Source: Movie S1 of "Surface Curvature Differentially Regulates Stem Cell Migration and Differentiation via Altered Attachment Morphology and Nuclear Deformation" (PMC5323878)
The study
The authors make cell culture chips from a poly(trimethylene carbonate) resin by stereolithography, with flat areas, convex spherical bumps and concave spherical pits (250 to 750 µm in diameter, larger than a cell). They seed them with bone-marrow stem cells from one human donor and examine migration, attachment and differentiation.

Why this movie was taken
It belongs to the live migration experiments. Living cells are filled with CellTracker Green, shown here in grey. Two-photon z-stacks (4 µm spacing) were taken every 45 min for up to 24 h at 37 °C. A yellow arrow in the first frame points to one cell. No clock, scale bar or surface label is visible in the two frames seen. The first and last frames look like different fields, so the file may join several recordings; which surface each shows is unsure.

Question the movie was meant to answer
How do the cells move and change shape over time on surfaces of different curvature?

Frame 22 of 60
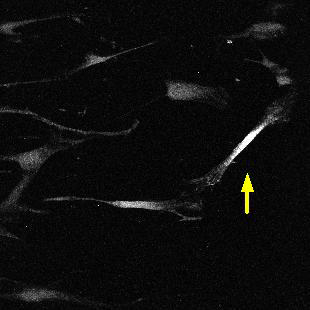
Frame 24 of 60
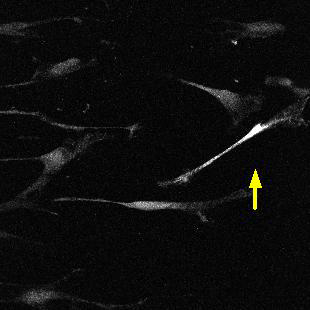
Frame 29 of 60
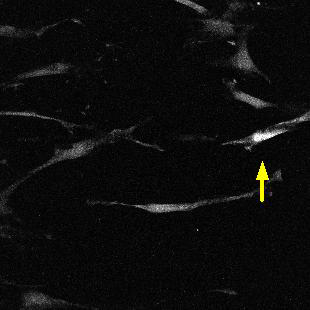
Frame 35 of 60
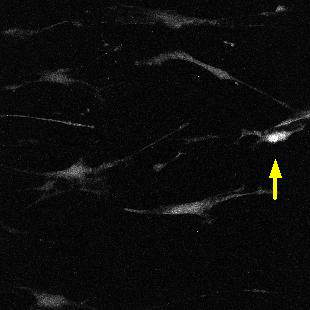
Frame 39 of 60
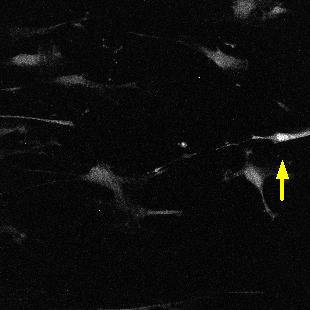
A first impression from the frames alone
A long process appears to be cut where another cell crosses it, and its far end becomes a free fragment. Seen: in frames 26-27 the process runs through the neighbour's advancing front and continues beyond it. By frame 29 the link at the crossing is faint. By frame 31 the process ends near the crossing and a separate dye-filled island lies beyond. The island still changes shape before it tightens. Notes call it a shed tip, but the break at the crossing suggests the crossing cell severed or peeled off the process. Inference: traction or adhesion by one cell could prune another cell's protrusion. Overlap in projection at different depths, or coincidental self-retraction, would look similar.

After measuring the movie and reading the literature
A stem cell's arm breaks near another cell
A stem cell's long thin arm thinned and broke close to where a neighbouring cell lay across it, leaving its tip behind, but three of the four arm breaks counted in this movie had no cell across them, so cutting by the neighbour is not shown.

Whether one cell cut the other cannot be settled from this file: the needed tests, fast two-colour z-stacks and break rates at and away from crossings, are not available. The counts that are available go against cutting. Of four arm breaks noted in the movie, one was near a crossing cell; of three clear crossings, one ended in a break there. Some of these were counted by eye.

Stem cells here sit in a concave pit and stretch long arms across it, held, the source paper says, at small distant points. The break itself is real, but later than first read. A thin arm from the left edge is overlapped by a neighbour, the crosser, from frame 25 or earlier. The link fades and recovers more than once while signal gathers in the tip. Tested against clean background, the thread is present on both sides of the crosser in frame 32, only on the stub side in frame 33, and on neither in frame 34. The tip stays behind as an island.

Two observations point to the crosser. The last thread ends on it in frame 33, and its body retracts in the interval of the break. A third looked promising: its arm bends near the thread in frame 33 and swings free in 34. But bends that large occur in 42% of arm segments in this movie and at 9% of positions, so this is weak evidence of contact.

Against cutting, the arm thinned over many frames and ran straight through the crossing in frame 32, with its clear kink 15-20 pixels away. The two overlapped for at least six hours first. Other arms broke with no cell across them and left similar pieces.

I favour rupture of a thinning arm whose tip was stuck down, with the crosser incidental or adding some load (68%). Severing by the crosser is possible (17%), as are overlap at different depths (9%) and a branch of the crosser mistaken for the arm (6%). Thinning, order of loss and the crosser's movement are seen; tension, adhesion, contact and cause are inferred or untested.

The other two movies show fixed cells. The paper and its supplement do not mention breakage, and the figure from this recording stops before the event. Breakage of fibres behind moving cells is known, as is loss of a protrusion to a neighbour that eats it. What remains new is a single association, not a mechanism.

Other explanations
1. The crosser severed or pulled the process apart: about 17%. For: thread ends on the crosser; its body jumps about 16 px in the break interval; its arm bends near the thread in frame 33 and swings free in 34. Against: 1 of 4 breaks and 1 of 3 crossings; a bend this large is found in 42% of arm segments and at 9% of positions, so it is weak evidence of contact; no deflection of the link before the break; retraction and rupture cannot be ordered.
2. Overlap at different depths with coincidental rupture: about 9%. For: the movie is a z-projection and Figure 2B shows cells at different heights. Against: only the bend and shared timing, both weak.
3. The far segment and island are a side branch of the crosser, which shares the path in frames 25-26: about 6%. Against: tip at x about 140 in frame 24, smooth tip positions after, collinear link on both sides in frame 32. Same dye in all cells, so not excluded.
Splicing, drift or bleaching: rejected.

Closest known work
Nearest opened: PMC7617726 (matching passages), review: fibres left behind migrating cells break and leave membrane bodies. Same: thread breakage leaving attached material. Differs: fibres about 100 nm thick and small vesicles; here a larger dye-filled piece of a long process. Left as new: only one unproven association with a crossing cell.
PMC9536838 (opened at matching passages): C. elegans germ-cell lobes are cannibalised by adjacent endodermal cells. Same: a cell loses a protrusion to a neighbour. Differs: the lobe is eaten; here the island stays for hours.
PMC5674152 (abstract only): retraction fibres eventually break and migrasomes detach.
PMC6781437 (abstract only): trogocytosis; no transfer is visible here.
PMC5988567 (abstract only): collision disassembles matrix adhesions and redistributes force.
PMC5323878 (source, opened): free-spanning extensions, no breakage.

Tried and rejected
Contact from the crosser's bend: first read as strong, but the null showed bends this large are common (42% of 262 segments, 9% of positions), so it was downgraded. Splice: frame-to-frame change is smooth over frames 24-40 (6-8 levels). Bleaching or focus: mean falls only from 12.3 to 11.3 between frames 24 and 36. Drift: a fixed speck near (88,106) moves a few pixels at most; the detector sometimes switched specks. First line-test null was contaminated by other cells (far link in frame 32 then p=0.09) and was replaced by a clean-field null (p=0.001). Least-cost paths after frame 33 ran onto the crosser; angle fits in frames 30, 31 and 35 were affected by branches or weak signal; stub detection after frame 37 jumps: none relied on. Ten literature queries, mostly returning unrelated papers.

